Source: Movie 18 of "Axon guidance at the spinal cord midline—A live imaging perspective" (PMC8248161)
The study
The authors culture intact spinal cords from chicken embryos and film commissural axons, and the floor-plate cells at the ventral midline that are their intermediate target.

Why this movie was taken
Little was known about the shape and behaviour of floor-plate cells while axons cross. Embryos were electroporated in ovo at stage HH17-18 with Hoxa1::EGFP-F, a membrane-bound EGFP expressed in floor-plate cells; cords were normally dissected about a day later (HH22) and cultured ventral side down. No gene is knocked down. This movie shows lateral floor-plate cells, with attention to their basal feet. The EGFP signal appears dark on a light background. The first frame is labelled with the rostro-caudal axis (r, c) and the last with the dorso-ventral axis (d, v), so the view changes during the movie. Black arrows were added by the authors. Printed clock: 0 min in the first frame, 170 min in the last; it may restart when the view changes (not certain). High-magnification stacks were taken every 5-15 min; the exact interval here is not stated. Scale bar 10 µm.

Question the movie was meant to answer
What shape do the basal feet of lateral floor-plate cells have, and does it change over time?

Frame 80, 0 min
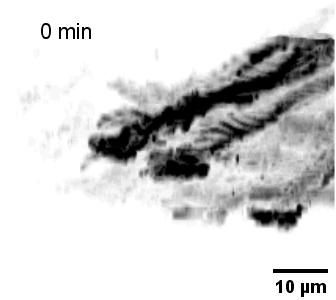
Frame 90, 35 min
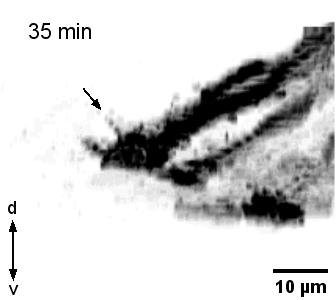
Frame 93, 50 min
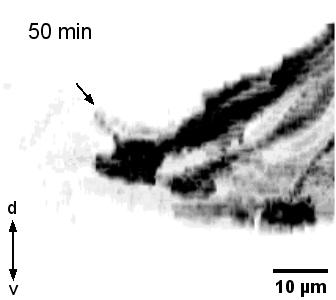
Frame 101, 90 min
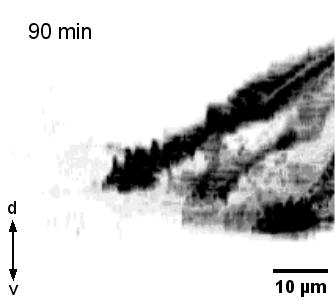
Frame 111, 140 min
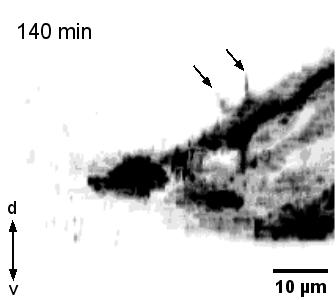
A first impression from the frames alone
The foot trades rostro-caudal breadth for dorso-ventral height as it retracts. Seen: between 0 and 75-80 min the foot loses its splayed extensions and open loops face-on and becomes a wedge roughly 5 µm wide. In the side view of the same period it becomes a tall dense block, roughly 7-8 µm dorso-ventrally at 70-85 min, set off by a narrow neck, then flattens to a taper at 90 min. Known: the companion movie describes medial feet as thin rostro-caudally and large dorso-ventrally. Inference: flat-broad and narrow-tall may be states one foot moves between, not fixed medial and lateral cell types. Membrane from withdrawn extensions could be stored in the taller block. Axial blur inflates height but should do so similarly at all times.

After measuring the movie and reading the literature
Floor-plate foot briefly thickens, without clear width trade
In one filmed chick spinal cord, the foot of one lateral floor-plate cell became taller in the back-to-belly direction for about 20 minutes, but its width hardly changed, so it did not clearly swap breadth for height.

First, the limits. One lateral foot in one culture could be measured in both views, from saturated projections, so volume, membrane flow and cause are untested.

That foot does become a tall block for a while. The two halves of the film show the same 170 minutes from below and from the side. In a fixed window over the distal foot, height is 5.3 µm at the start, 6.0-6.6 µm at 25-60 min, 7.9 µm at 65-85 min and 4.3 µm at 90-115 min. The peak survives most thresholds and rank normalisation, but is lost at the darkest threshold. A neighbouring cell's apparent height also rises, from 2.6 to 5.2 µm, so part of the gain may be display inflation; that cell does not fall after 85 min, whereas the foot does. The stalk behind the foot is thinnest at the same time.

The exchange of breadth for height is much weaker. The foot body stays near 4 µm until its late narrowing. What disappears is the halo of extensions: face-on area goes from 60 to 37 µm². During the first 75 minutes loss of splay and gain of height run together. Afterwards they part: height halves while area stays the same, and at the end the foot is both narrow and low. Step-to-step changes are unrelated, and only one of the two height rises has a retracted tip. Some signs favour the exchange: width dips by 2-3 pixels at both rises, and an open ring returns at the tip at 90-100 min. In the one medial foot measured, height and width vary together.

I favour a transient thickening during a ventral shift. Relative to a neighbouring cell, the foot's lower edge moves ventrally first, then its upper edge follows. Foot and stalk change oppositely from step to step (rho -0.47), but not reliably over the whole movie (rho -0.35, p 0.43), so transfer of material is only inferred. Overlap of structures in projection is the strongest ordinary rival, since protrusions lie over the same columns.

The source paper describes protrusions and thin, tall medial feet; Figure 11g shows this foot for its first 15 min only, and its cartoon shows no thickening. The nearest other paper describes ramified, flattened floor-plate processes without a time course in what I read. I found no report of a foot thickening live, but this single case cannot support convertible cell states.

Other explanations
1. Reversible exchange of breadth for height (first reader). For: opposing trends at 0-75 min (rho -0.58 width, -0.76 splayed area), the small width dips at both height rises, and an open ring at the tip at 90-100 min as height falls. Against: no inverse relation after 80 min or step to step, no recovery of splayed area, a second height rise with the tip extended, and low height with a narrow foot and a withdrawn tip at 155-170 min. About 12%.

2. Projection overlap: a protrusion or second labelled process lies over the foot. For: dorsal spikes and a rostral stub share its columns at 65-75 min; several strands overlap face-on. Against: the block is about 8 µm long and survives a 5 px opening at 7.8 µm. Not excluded; separate planes are needed. About 28%.

3. Display artefact: bleach correction, saturation, axial blur. For: projections were bleach-corrected, the peak is lost at threshold 20, and a neighbouring cell's apparent height rises from 2.6 to 5.2 µm by 65-85 min, so part of the foot's rise may be inflation. Against: that neighbour does not fall after 85 min (5.3 µm), height-neighbour rho is -0.08, rank thresholds keep the peak, and data were 3D deconvolved. About 15%.

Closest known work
PMC8248161 (opened; source, nearest): same foot, protrusions and medial foot geometry. Left as new: only the time course of body thickness in one lateral foot.
PMC7775108 (opened, passages): chick floor-plate glia have a ramified, 'squid-like' basal process with pillars much larger left-right than rostro-caudally; reconstructed shapes, no time course of glial shape in the passages read.
PMC9974137 (opened, passages): MYH9/MYH10 control endfoot branching, protrusion and attachment in mouse cortical radial glia; different tissue, no transient thickening in the passages read.
PMC8995095 (abstract only): dynamic protrusions of chick neuroepithelial apical endfeet; the other end of the cell.
Six searches found no paper reporting a floor-plate foot changing thickness live.

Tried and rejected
My own earlier reading, that material builds up on the dorsal side, was dropped: edge tracking shows the rise comes mostly from the ventral edge. Tip-aligned windows gave height-tip correlations of 0.6-0.7 that the moving window builds in. Longest dark run per column was noisy because runs split. Companion-foot height failed as a control. Face-on x drift differed between regions, so retraction distance may include drift. Foot and tissue descend together by about 7-8 µm over the movie, so edges were read relative to neighbours.

